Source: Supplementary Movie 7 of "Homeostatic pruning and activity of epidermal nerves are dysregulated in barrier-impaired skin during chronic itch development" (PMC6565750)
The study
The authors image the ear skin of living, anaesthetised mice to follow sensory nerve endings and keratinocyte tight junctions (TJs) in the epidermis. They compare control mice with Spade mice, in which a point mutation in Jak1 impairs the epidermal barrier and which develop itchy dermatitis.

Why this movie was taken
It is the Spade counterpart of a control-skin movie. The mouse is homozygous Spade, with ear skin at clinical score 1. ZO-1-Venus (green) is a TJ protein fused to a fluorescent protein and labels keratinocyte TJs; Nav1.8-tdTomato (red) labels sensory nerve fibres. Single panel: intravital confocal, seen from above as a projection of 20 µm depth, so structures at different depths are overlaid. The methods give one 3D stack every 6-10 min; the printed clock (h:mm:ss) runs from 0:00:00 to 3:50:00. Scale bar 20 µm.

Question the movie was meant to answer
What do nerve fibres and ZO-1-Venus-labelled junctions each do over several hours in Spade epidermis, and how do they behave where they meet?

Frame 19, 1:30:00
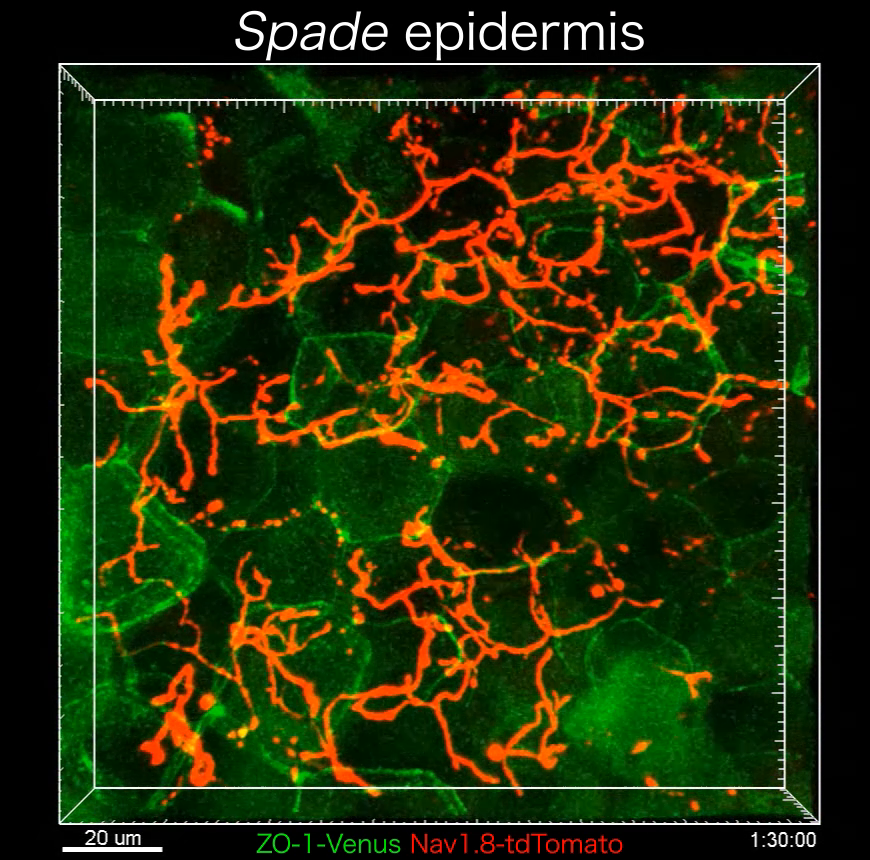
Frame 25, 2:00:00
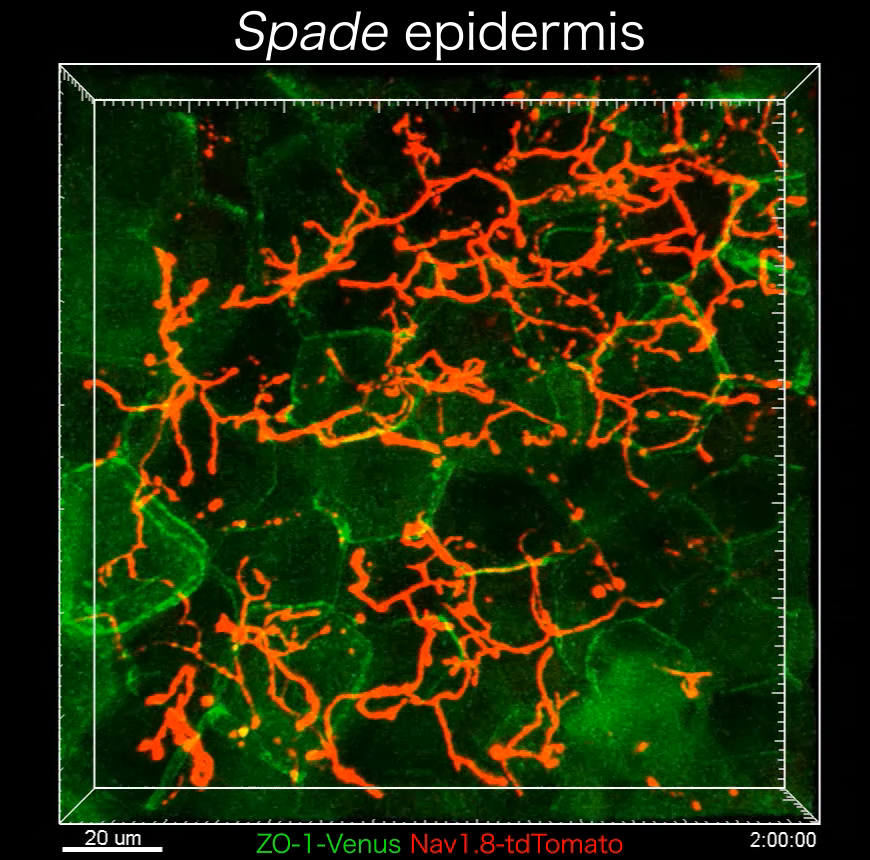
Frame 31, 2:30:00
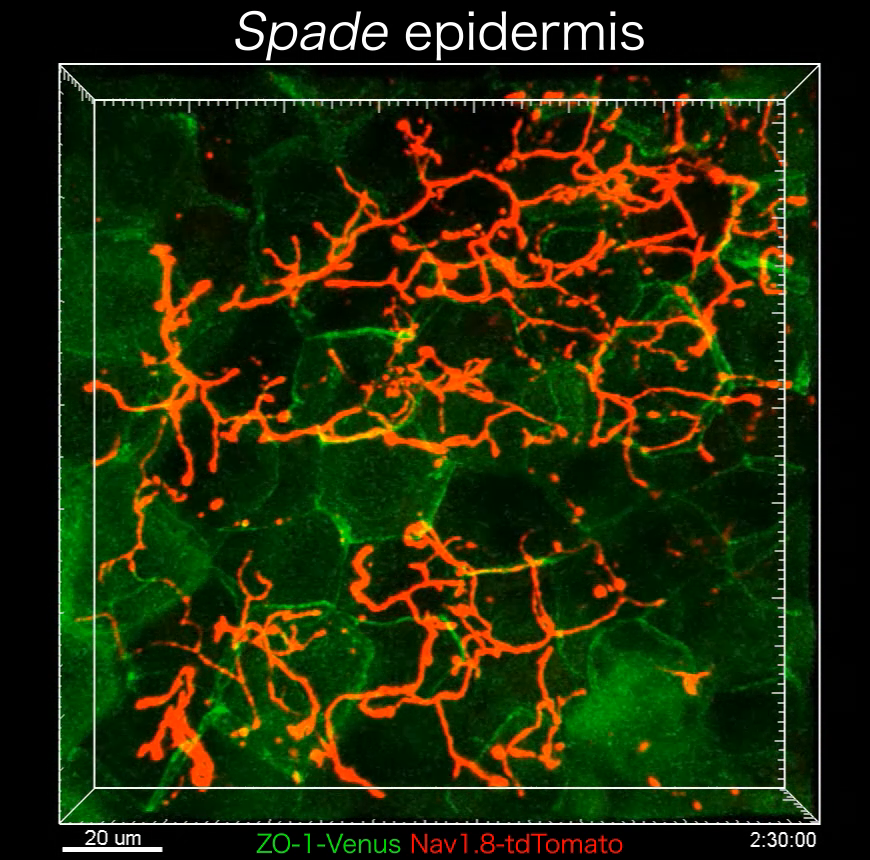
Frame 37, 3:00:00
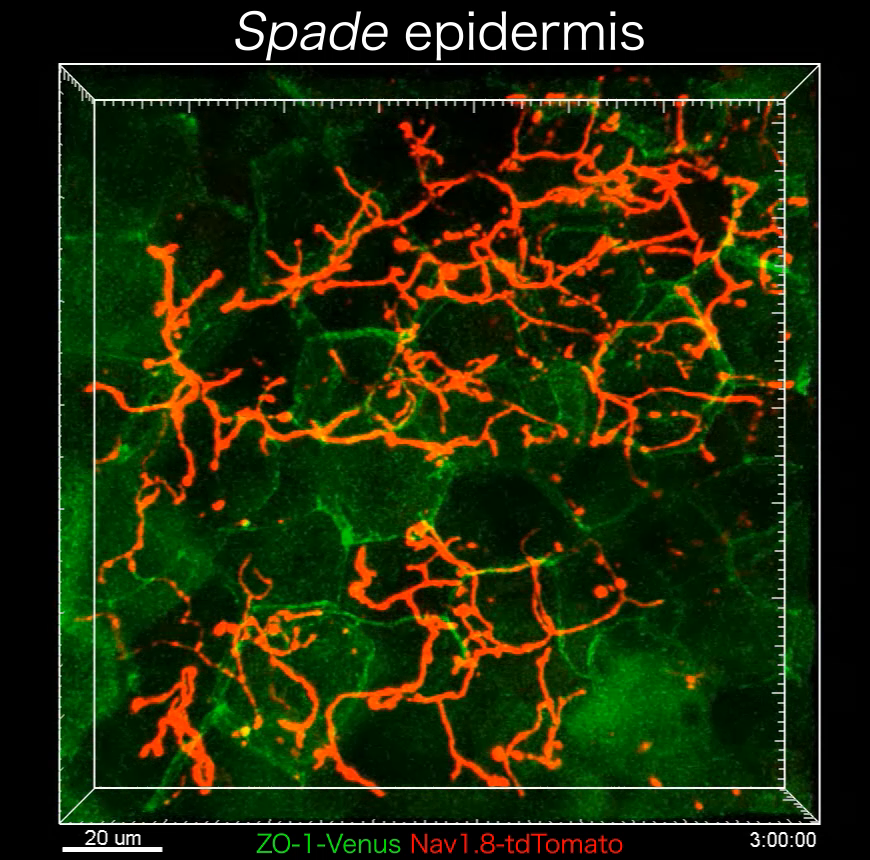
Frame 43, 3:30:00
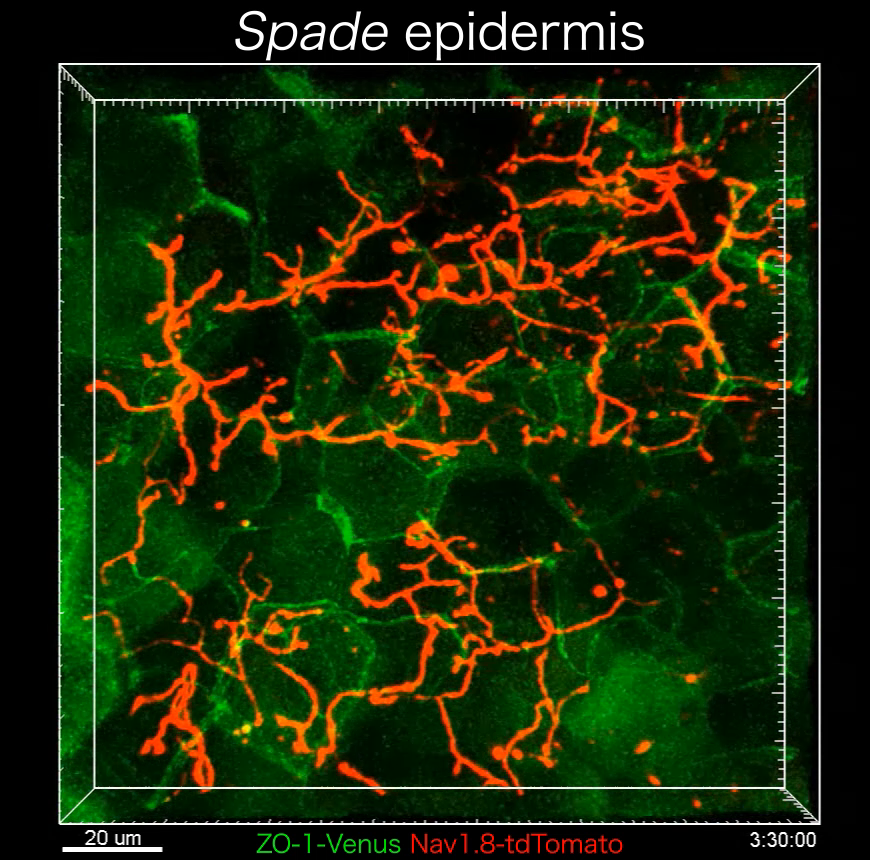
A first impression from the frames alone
A thread of ZO-1 comes to occupy the same path as a lost stretch of nerve. Seen: a stretch of roughly 5 µm of the crossing fibre loses nearly all its tdTomato between about 1:20 and 2:30. A thin ZO-1 line then follows the same path and joins the surviving ends. The cell's bright doubled belt fades at 2:10-2:30 and finer ZO-1 lines remain inside it. Established: granular keratinocytes replace an outer junction with a smaller one beneath it. Inference: the new junction may cut the fibre and seal its track, or ZO-1 may gather on a fibre already thinned. A junction shaped by the nerve's track would be unusual, since new belts normally follow cell-cell edges. The thinning starts before the belt fades, so loss of the outer belt is probably not the trigger.

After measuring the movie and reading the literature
Junction protein fills path behind one retreating nerve
In one spot of itchy-mouse skin, a nerve fibre broke where a new skin-cell seam crossed it, and as one broken end shrank back a thin line of the seam protein ZO-1 grew brighter along the path it had left.

This is one event in one cell, and the mechanism cannot be tested from the movie: there is no membrane label, depth stack or tracer. What follows separates what is seen from what is inferred.

Granular keratinocytes renew their barrier by making a smaller tight-junction polygon beneath an old one (PMC5127639). The source paper shows that fibres lying across a new junction are cut, more slowly in Spade skin. The left-edge cell in Movie 7 shows that first step. A thin ZO-1 line is visible inside the bright belt by about 0:20-0:40, and the fibre thins at its crossing from 0:30-0:40, earlier than the first reader said. The belt fades only at 2:20-2:30, so its loss is not the trigger.

The second step is not in the paper. The upper-left nerve end shrinks from about 6 to 1.4 µm from its branch point between 1:30 and 3:50 (rescaled with). A curved ZO-1 thread, finally about 6 µm long, takes its path and stops at the red end. Red bleeds into green, but a neighbouring fibre shows what that predicts: as its red fades, its green falls from 42 to 12. On the thread green rises instead, 38 to 89 nearest the nerve end and 33 to 65 in the middle. The same path shifted sideways gains at most 9, against 41 on the path.

Several measurements go against a simple reading. Beside the crossing the change is small and masking remains possible. Nearest the end, green rises from 34 to 60 while the fibre is still bright red, so ZO-1 is not merely filling an empty track. Movie 9, an oblique view of the same event, shows the thread joining both ends at 2:30-3:00 but patchy at 3:10. Across Movie 7 lost nerve carries no more ZO-1 than surviving nerve; control Movie 6 gives the same answer. No repeat was seen in four other movies, three of them only sampled by eye.

The main rival is ordinary: the nerve lay on a cell-cell border and a new junction formed there, as along the 'stuck' fibre of Fig. 4e,f. The dead end and growth with the tip favour, narrowly, ZO-1 at the membrane that had lined the fibre. Fly and fish epidermal sheaths carry junction proteins, and a few may outlast their dendrites (PMC6450671). I found no report of a lasting ZO-1 line behind a retreating nerve in mammalian skin (searches 25-28, 34, 35, 38). Original stacks, a membrane label and 1-2 min sampling would decide.

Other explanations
A. Ordinary new TJ edge on a cell-cell border where the nerve already lay (about 38%). For: the thread meets straight arms at a three-way point; ZO-1 rises before red is gone; Movie 8 and Fig. 4e,f show a TJ along a fibre; connecting edges between polygons are known. Against: it dead-ends at the red end and lengthens with it; a polygon edge should reach another vertex.

B. Present throughout, hidden by bleed-through in a maximum projection (about 10%). Possible for the 30-40% stretch. Contradicted in the other two: green rises as red falls, whereas the neighbour fibre's green falls with red.

C. Overlay of different depths (about 5%). Against: coincident at both nerve ends in oblique Movie 9; depth itself not measured.

D. Drift, focus, bleaching (about 2%). Against: shifted-path null; bleaching cannot raise green.

E. ZO-1 gathers on any thinned fibre: rejected. The neighbour fibre gains none (its cell has little green) and lost pixels equal kept.

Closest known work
Nearest, opened: PMC6565750 (source). Same: nerve severed at a new TJ; ZO-1 gathering at nerves. Left as new: a line several µm long that lasts over an hour and lengthens with one retreating end, in Spade; theirs are transient puncta, without pruning in Spade.

PMC6450671 (passages opened). Same: fly and zebrafish epidermis recruits junction proteins along neurites, likely autotypic seals; a few sheaths without a dendrite are suggested to persist after retraction. Differs: not ZO-1, not mammal; sheaths form around a present neurite.

PMC5127639 (passages opened): inner TJ polygon replaces outer, with edges joining vertices; the passages read do not concern nerves.

PMC10791129 (passages opened): human keratinocyte ensheathment and Cx43; nothing on ZO-1 or retraction in the passages returned.

PMC12959408 (abstract only): myelin sheaths outlast axons; loose analogy.

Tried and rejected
Unmasking: rejected in two of three stretches, open in the third. Sideways-shifted null: thread stands out. Neighbour thinning fibre: negative, green falls with red. Depth overlay: oblique Movie 9 agrees until 3:00, patchy at 3:10. General ZO-1 gain on lost nerve: negative in Movie 7 and in control Movie 6. The segment test in Movie 7 (4 of 76 at >=0.8, none of them this thread) is insensitive; the Movie 6 test was not shown to find a visible positive, so its negative is weak. The arc near (340,520) was an apparent second case, but a TJ was already visible there before the fibre fragmented. Belt loss as trigger: rejected on timing. The 3:40 green-front value is an outlier from a dip in the thread.

